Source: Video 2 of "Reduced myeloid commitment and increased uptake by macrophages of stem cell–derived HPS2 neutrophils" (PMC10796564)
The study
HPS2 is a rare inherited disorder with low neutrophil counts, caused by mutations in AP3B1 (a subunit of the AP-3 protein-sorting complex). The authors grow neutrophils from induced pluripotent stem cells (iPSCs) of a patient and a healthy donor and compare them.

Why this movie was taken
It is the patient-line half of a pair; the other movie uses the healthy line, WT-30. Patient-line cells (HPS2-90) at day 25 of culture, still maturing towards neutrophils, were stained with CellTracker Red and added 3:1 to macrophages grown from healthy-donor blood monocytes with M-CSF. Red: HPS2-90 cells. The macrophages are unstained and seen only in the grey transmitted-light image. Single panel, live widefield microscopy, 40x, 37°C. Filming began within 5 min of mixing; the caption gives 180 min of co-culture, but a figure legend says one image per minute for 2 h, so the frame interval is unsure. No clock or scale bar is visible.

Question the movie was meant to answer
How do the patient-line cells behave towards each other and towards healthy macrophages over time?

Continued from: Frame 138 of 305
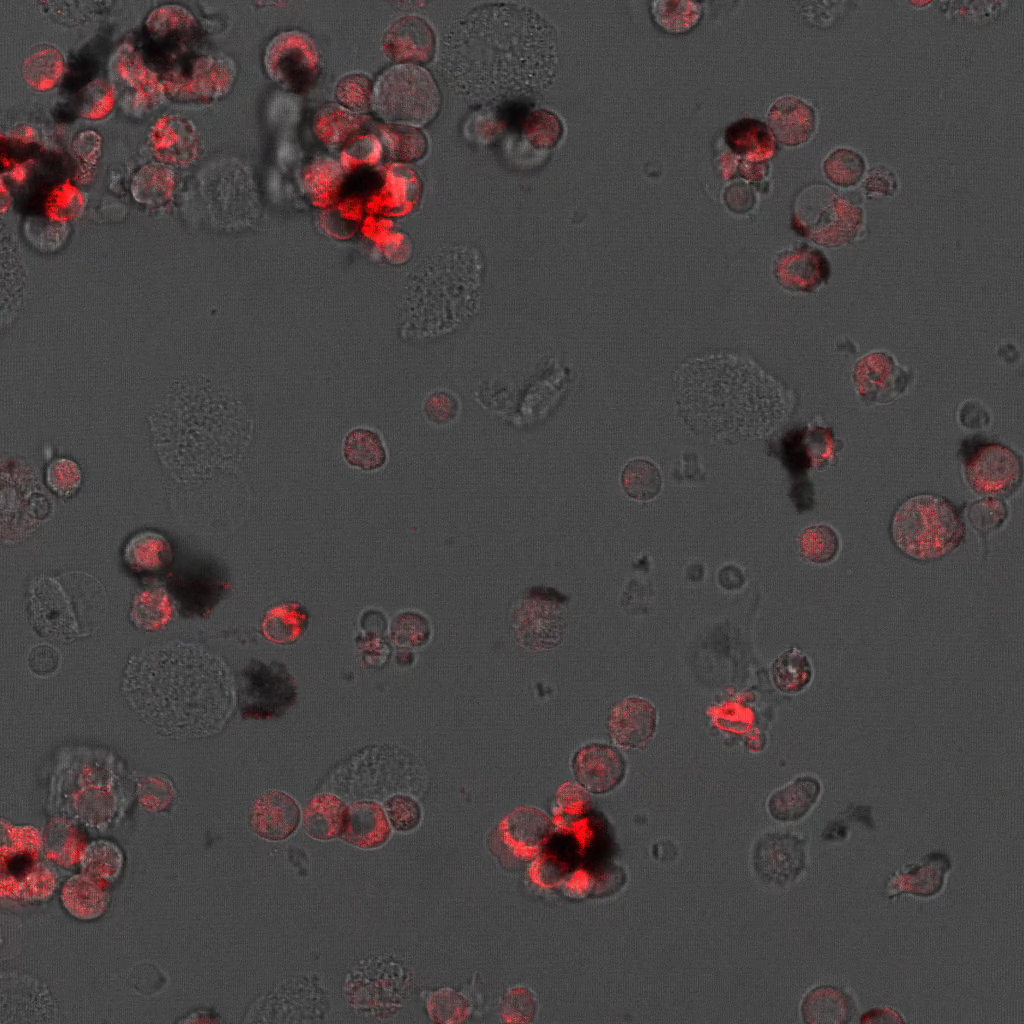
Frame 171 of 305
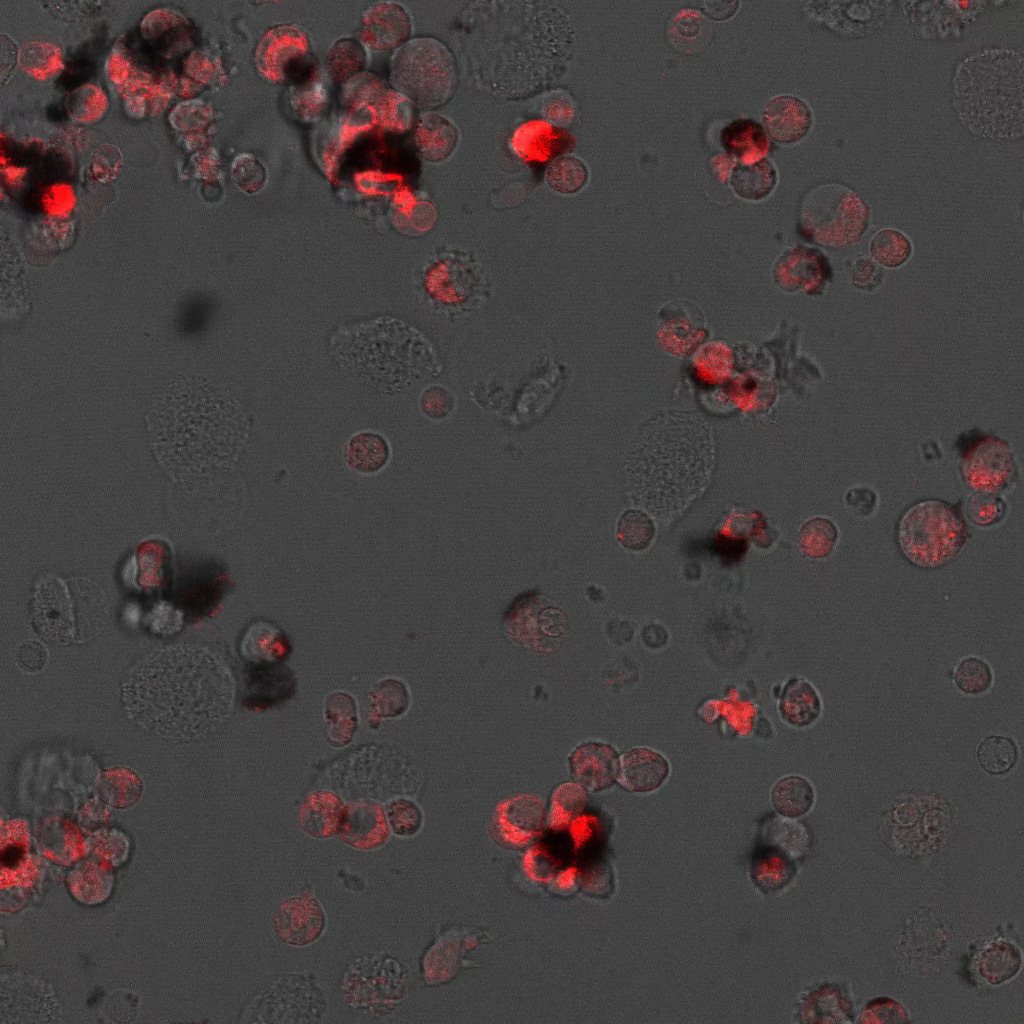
The macrophages keep moving and take none of the damaged-looking patient cells within reach. The one beside the large clump rounds its corners, reorients and crawls away; the right-central one lengthens and slides from the debris-laden cell to a small round patient cell, meeting it without a visible cup. The crumpled cell at lower right stays ragged and CellTracker-bright throughout. Near the large clump, the rough patient cells become a lobed string of small labelled pieces, perhaps fragmentation, although rounder bodies begin to separate from it. The small macrophage there blurs, probably lifting off, and is lost, so uptake cannot be excluded.

Other lobed cells recover. At upper right, the lobes I read as fragments draw together into one smooth, round cell, and the peanut-shaped cell at lower right becomes a smooth sphere, which favours reversible blebbing over apoptosis in both. The upper-right swollen cell goes the other way: its dye is squeezed into a crescent beside an enlarging pale dome.

A labelled cell appears below the large clump with a lasting spiky fringe and its dye pushed to one side, perhaps spreading, perhaps blebbing. A drifting clump settles at right and gathers up a lone patient cell. The fourth cell leaves the row on the lower macrophage.

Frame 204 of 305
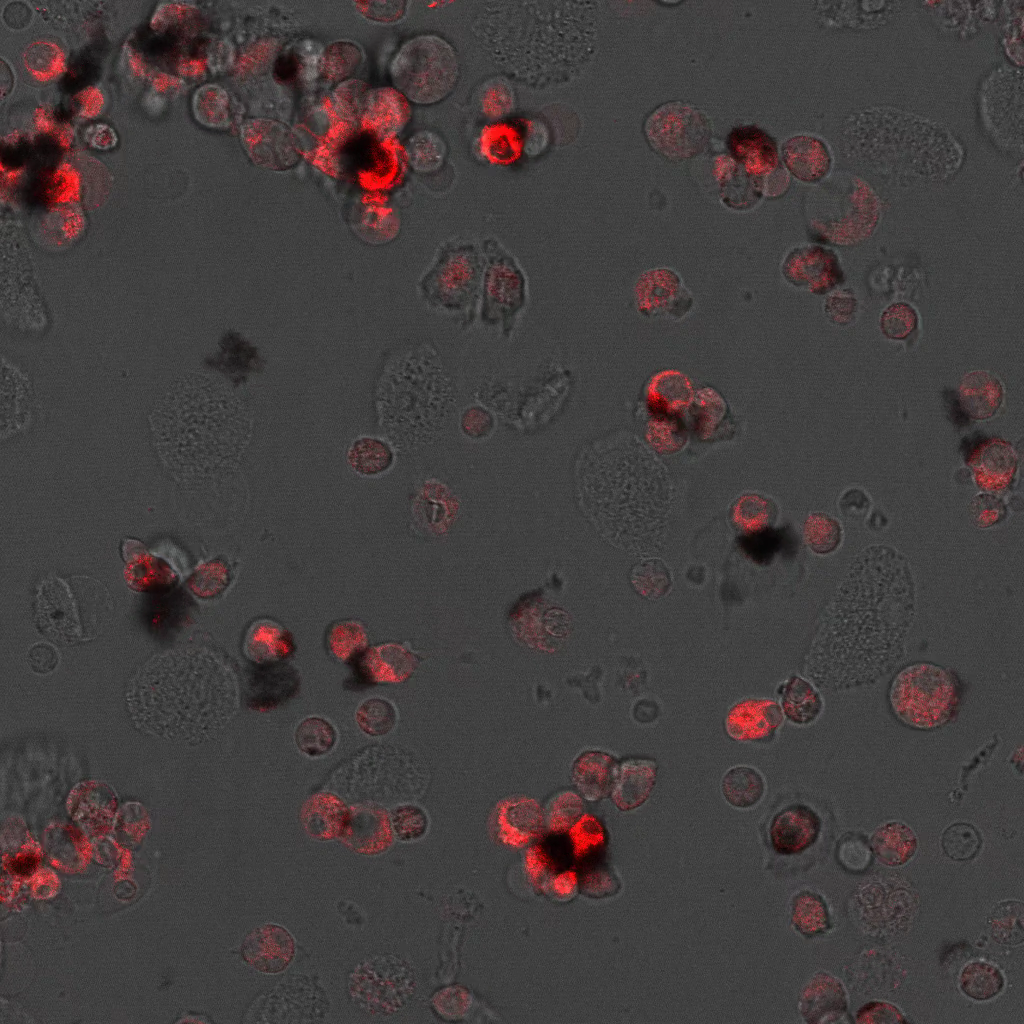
Patient cells are spreading and recovering shape more than dying in this interval. The crumpled cell at lower right draws its pieces in and becomes a compact, two-lobed body still full of CellTracker, so I withdraw my suspicion that it had died. Near the large clump, the string of small pieces also pulls together: it resolves into rounded, labelled cells, two of which end pressed into one oval outline at the clump's edge. Strong, reversible cortical contraction fits both, though later survival is unproven.

Below the large clump, the fringed cell widens into a flat, angular cell with trailing processes, favouring spreading over blebbing. A spiky cell leaves the right-central cluster with a labelled companion, separates from it, rounds up and crosses to flatten beside the fringed cell. In the lower-left cluster, a round cell abruptly narrows to a dye-filled stalk over a thin sheet, which could be its own lamella or a macrophage's.

The right-central macrophage keeps hold of its small patient cell, the central macrophage touches a round one, and a macrophage arrives near the recovered cell; none forms a cup. The three joined cells stay put. At upper right, the swollen cell remains a dye crescent beside a pale dome.

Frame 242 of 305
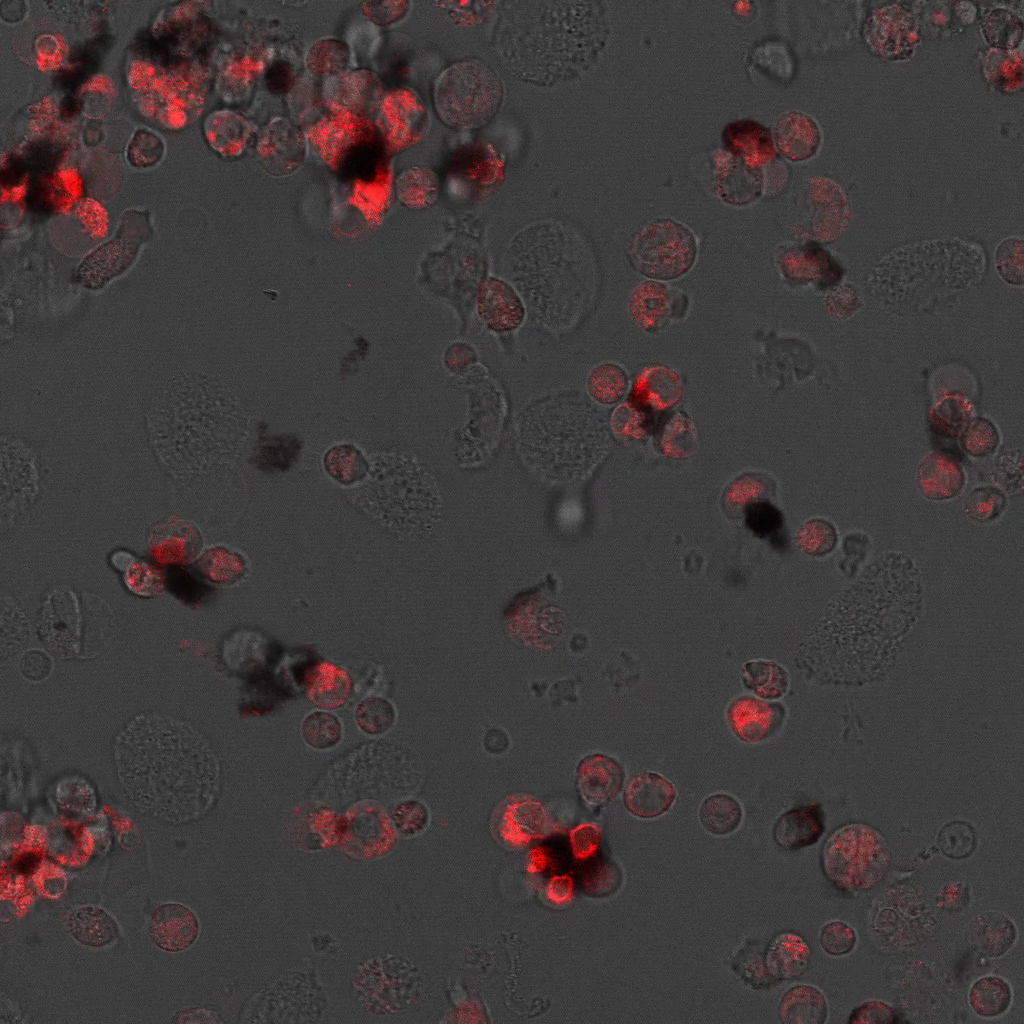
Macrophages are crawling more than eating: several keep hold of patient cells as they move, yet none forms a visible cup. The right-central macrophage tapers toward the small round cell it met earlier and the two shift together, so it is probably towing it. That companion shows CellTracker specks whenever it is in focus, which makes it a patient cell, before it blurs above the focal plane. The central macrophage slides around a round patient cell pressed to its edge.

Below the large clump, one of the two spread cells stretches a tail onto the fast macrophage; that macrophage then swings round and spreads, with its own small patient cell still at its tip. Contact may have provoked the turn. The stretched cell contracts into a compact, dye-filled body while its neighbour stays thin and ragged, and another macrophage arrives beside them. An elongated, labelled cell crawls in at left. The recovered lower-right cell is rounder and smoother, further supporting survival.

Two patient cells now look swollen: the upper-right one is about a third wider than when round, and one of the three joined cells grows a pale dome. Local membrane failure or a giant bleb could do this. In the large clump, a round outline contains many bright lumps; it could be a macrophage holding prey, but crowded patient cells fit equally well, and I followed no entry.

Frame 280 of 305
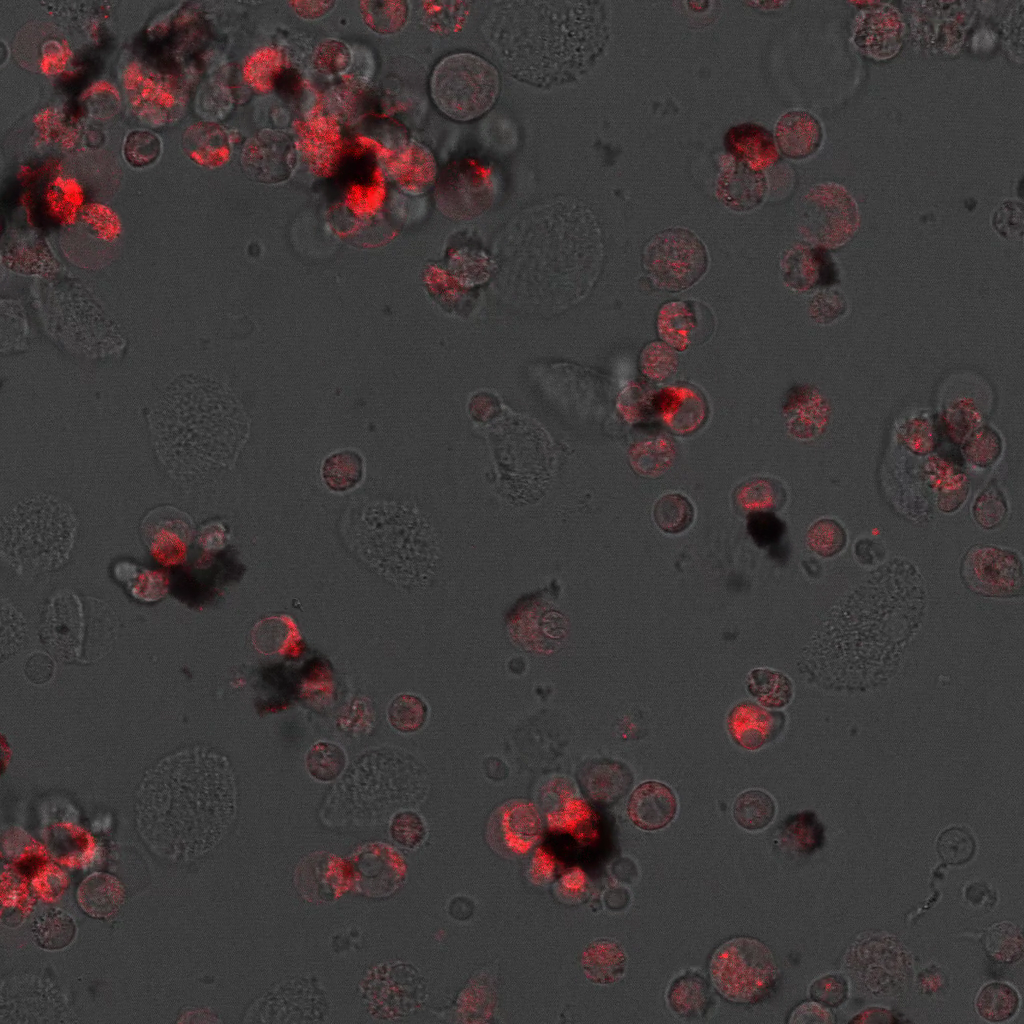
Long patient-macrophage contacts are ending with the patient cells outside. Two of the three joined cells separate from the lower macrophage, still paired and dye-filled though one carries a pale dome, while the third stays at its margin. This is the clearest evidence yet that prolonged touching need not lead to engulfment. The central macrophage also leaves its round patient cell, although the small, fast macrophage broadens with its own still at its tip.

In the right-hand cluster, a large smooth patient cell breaks into blebs within about five frames. A labelled cell with trailing fibres then crawls up, and a macrophage follows and spreads around one side of the cluster. It may be responding to the damage, but one sequence cannot show that. Labelled cells overlap its outline, so this could be early phagocytosis or adhesion; no closed cup shows.

At left, the crawling patient cell rounds up, stretches again and reaches the clump as a macrophage spreads nearby. Below the large clump, the ragged cell also contracts, leaving two compact bodies, which fits reversible spreading rather than breakdown. The tapered macrophage swings against the right-central cluster and lifts out of focus; its companion is blurred and partly hidden there, so towing remains likely but unproven.

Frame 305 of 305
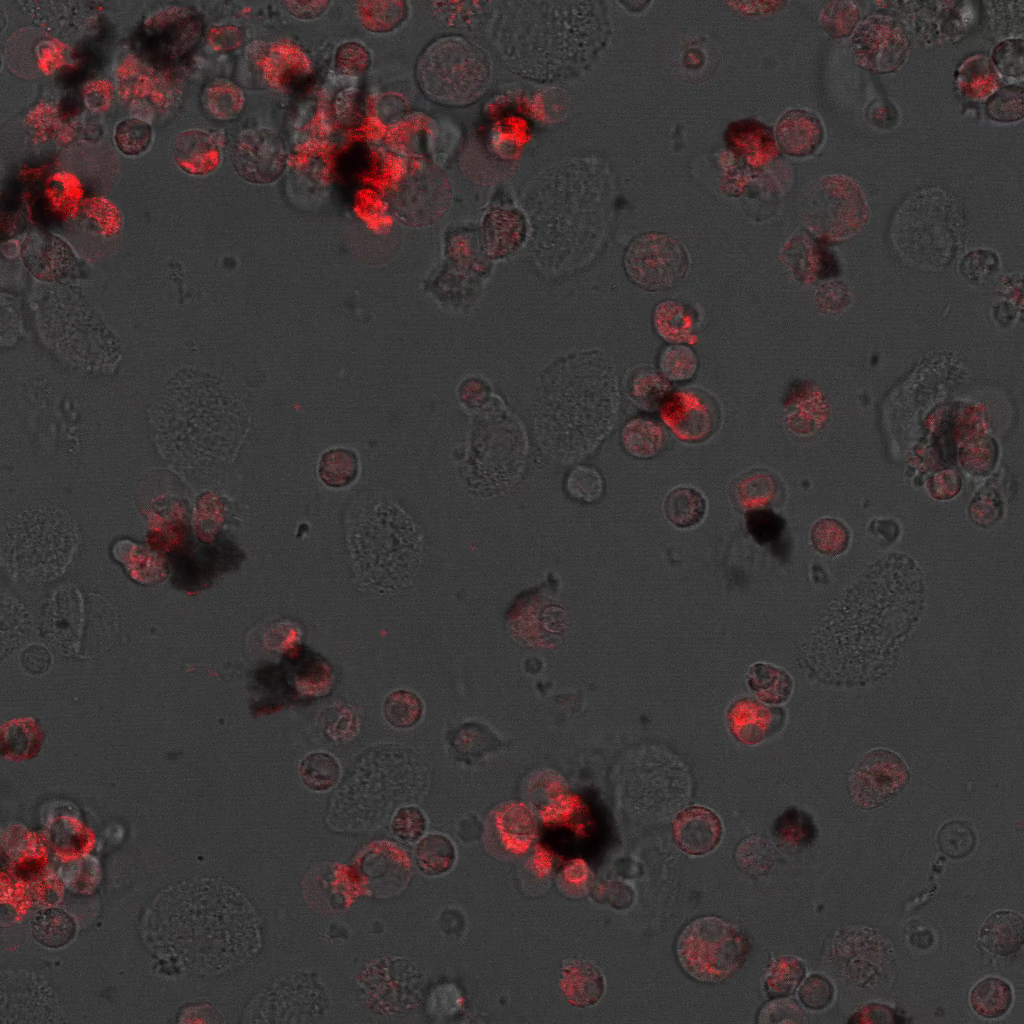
The movie ends with macrophages still crawling past and holding patient cells, with no engulfment I could follow. In the right-hand cluster, the labelled cell that overlapped the macrophage comes back out among its neighbours, and the blebbed cell stays outside as the macrophage slides along the group. That favours adhesion over the early phagocytosis I raised. Another macrophage skirts the lower central cluster and spreads beyond it against a round patient cell. The tapered macrophage flattens again with a round cell at its tip that shows faint CellTracker once in focus, so it is probably the patient cell it has held since mid-movie and has been towing. The fast macrophage also still holds its small patient cell at its tip.

Below the large clump, one compact patient cell stretches toward a macrophage and then rounds up against it, while its partner spreads a ragged skirt, so both remain changeable. Pale, dye-poor domes bulge from several cells in the clumps, a swelling I have not seen reverse. Uptake hidden in the clumps remains possible. Patient cells here cling, crawl and reversibly change shape; only the WT-30 movie can show whether that, or the scarce uptake, is specific to HPS2.

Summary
Macrophages normally clear dying neutrophils by recognising surface "eat-me" signals and closing a membrane cup around them. Here, contact was common and long-lasting but I followed no such uptake. Times assume 305 frames span 180 min (about 35 s each), which is uncertain.

During the first 8 min (frames 1-14), patient cells and ready-made clumps settled. Some patient cells polarised; one travelled with a macrophage, crossed it and left whole by about 19 min (frame 33). A lone cell stuck to a pair within 3 min (frame 5), and a macrophage came to lie against these three by about 12 min (frame 20). Two of them separated from it, still paired, from about 150 min (frame 258). Patient cells repeatedly spread, blebbed and rounded up, probably through changing actin protrusion and cortical contraction. From mid-movie, a few swelled into pale domes. Two macrophages still held patient cells at their tips at the end. CellTracker dimmed widely, but the transmitted image darkened too and flattening alone hid the dye, so dimming does not show death.

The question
The movie answers partly. Patient cells cling to one another, but most clumps landed already joined (frames 3-14 and 56), and clumping shows no steady rise. Groups hold roughly a third to two thirds of the labelled area here against at most about a quarter in the WT-30 movie, a difference already present early, so it mostly precedes filming; one field each cannot tie it to HPS2. Some cells crawl and change shape, while others mostly drift. With macrophages, they touch, crawl over them or are towed, for up to about two hours (frames 20-258; 65-305), and several leave intact. Uptake is possible in this pairing: the paper's confocal movie shows a patient cell engulfed by a macrophage. Here, uptake inside clumps, loss out of focus and dye-containing cells of uncertain identity remain possible. Death of individual cells is also unproven. Spreading, blebbing and pale domes occur among WT-30 cells too, so none is specific to HPS2.

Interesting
Crumpling can reverse. One patient cell crawled, lay flat and nearly invisible from about frame 40, contracted into a bright ball by frame 119, crumpled by 138, and was compact by 204 and smoother by 242. Several other lobed cells also re-rounded (frames 33-66, 97-145 and 138-184). I am confident of the shape recovery, less so of survival. Blebbing is also a normal part of amoeboid movement in leukocytes [PMC10778383]. Annexin V, a viability dye and a myosin inhibitor would test this.

Ballooning may mark real damage instead. The upper-right cell blebbed at frame 28, grew a pale dome from about frame 108 and was about a third wider by 218, with its dye in a crescent; the dome persisted to the end. Osmotic swelling, a giant bleb or light damage are possible. A viability dye and unilluminated fields would separate these.

Two dye-holding cells are not evidence of feeding here. A cell with a ringed body entered at frame 32 already carrying it, and a granular cell at the bottom showed scattered CellTracker on entry (frames 76-92). Each may be a labelled cell with a nucleus or vacuoles, or may have fed beforehand. Labelled macrophages, a pH-sensitive cargo dye and cytochalasin D would test uptake.

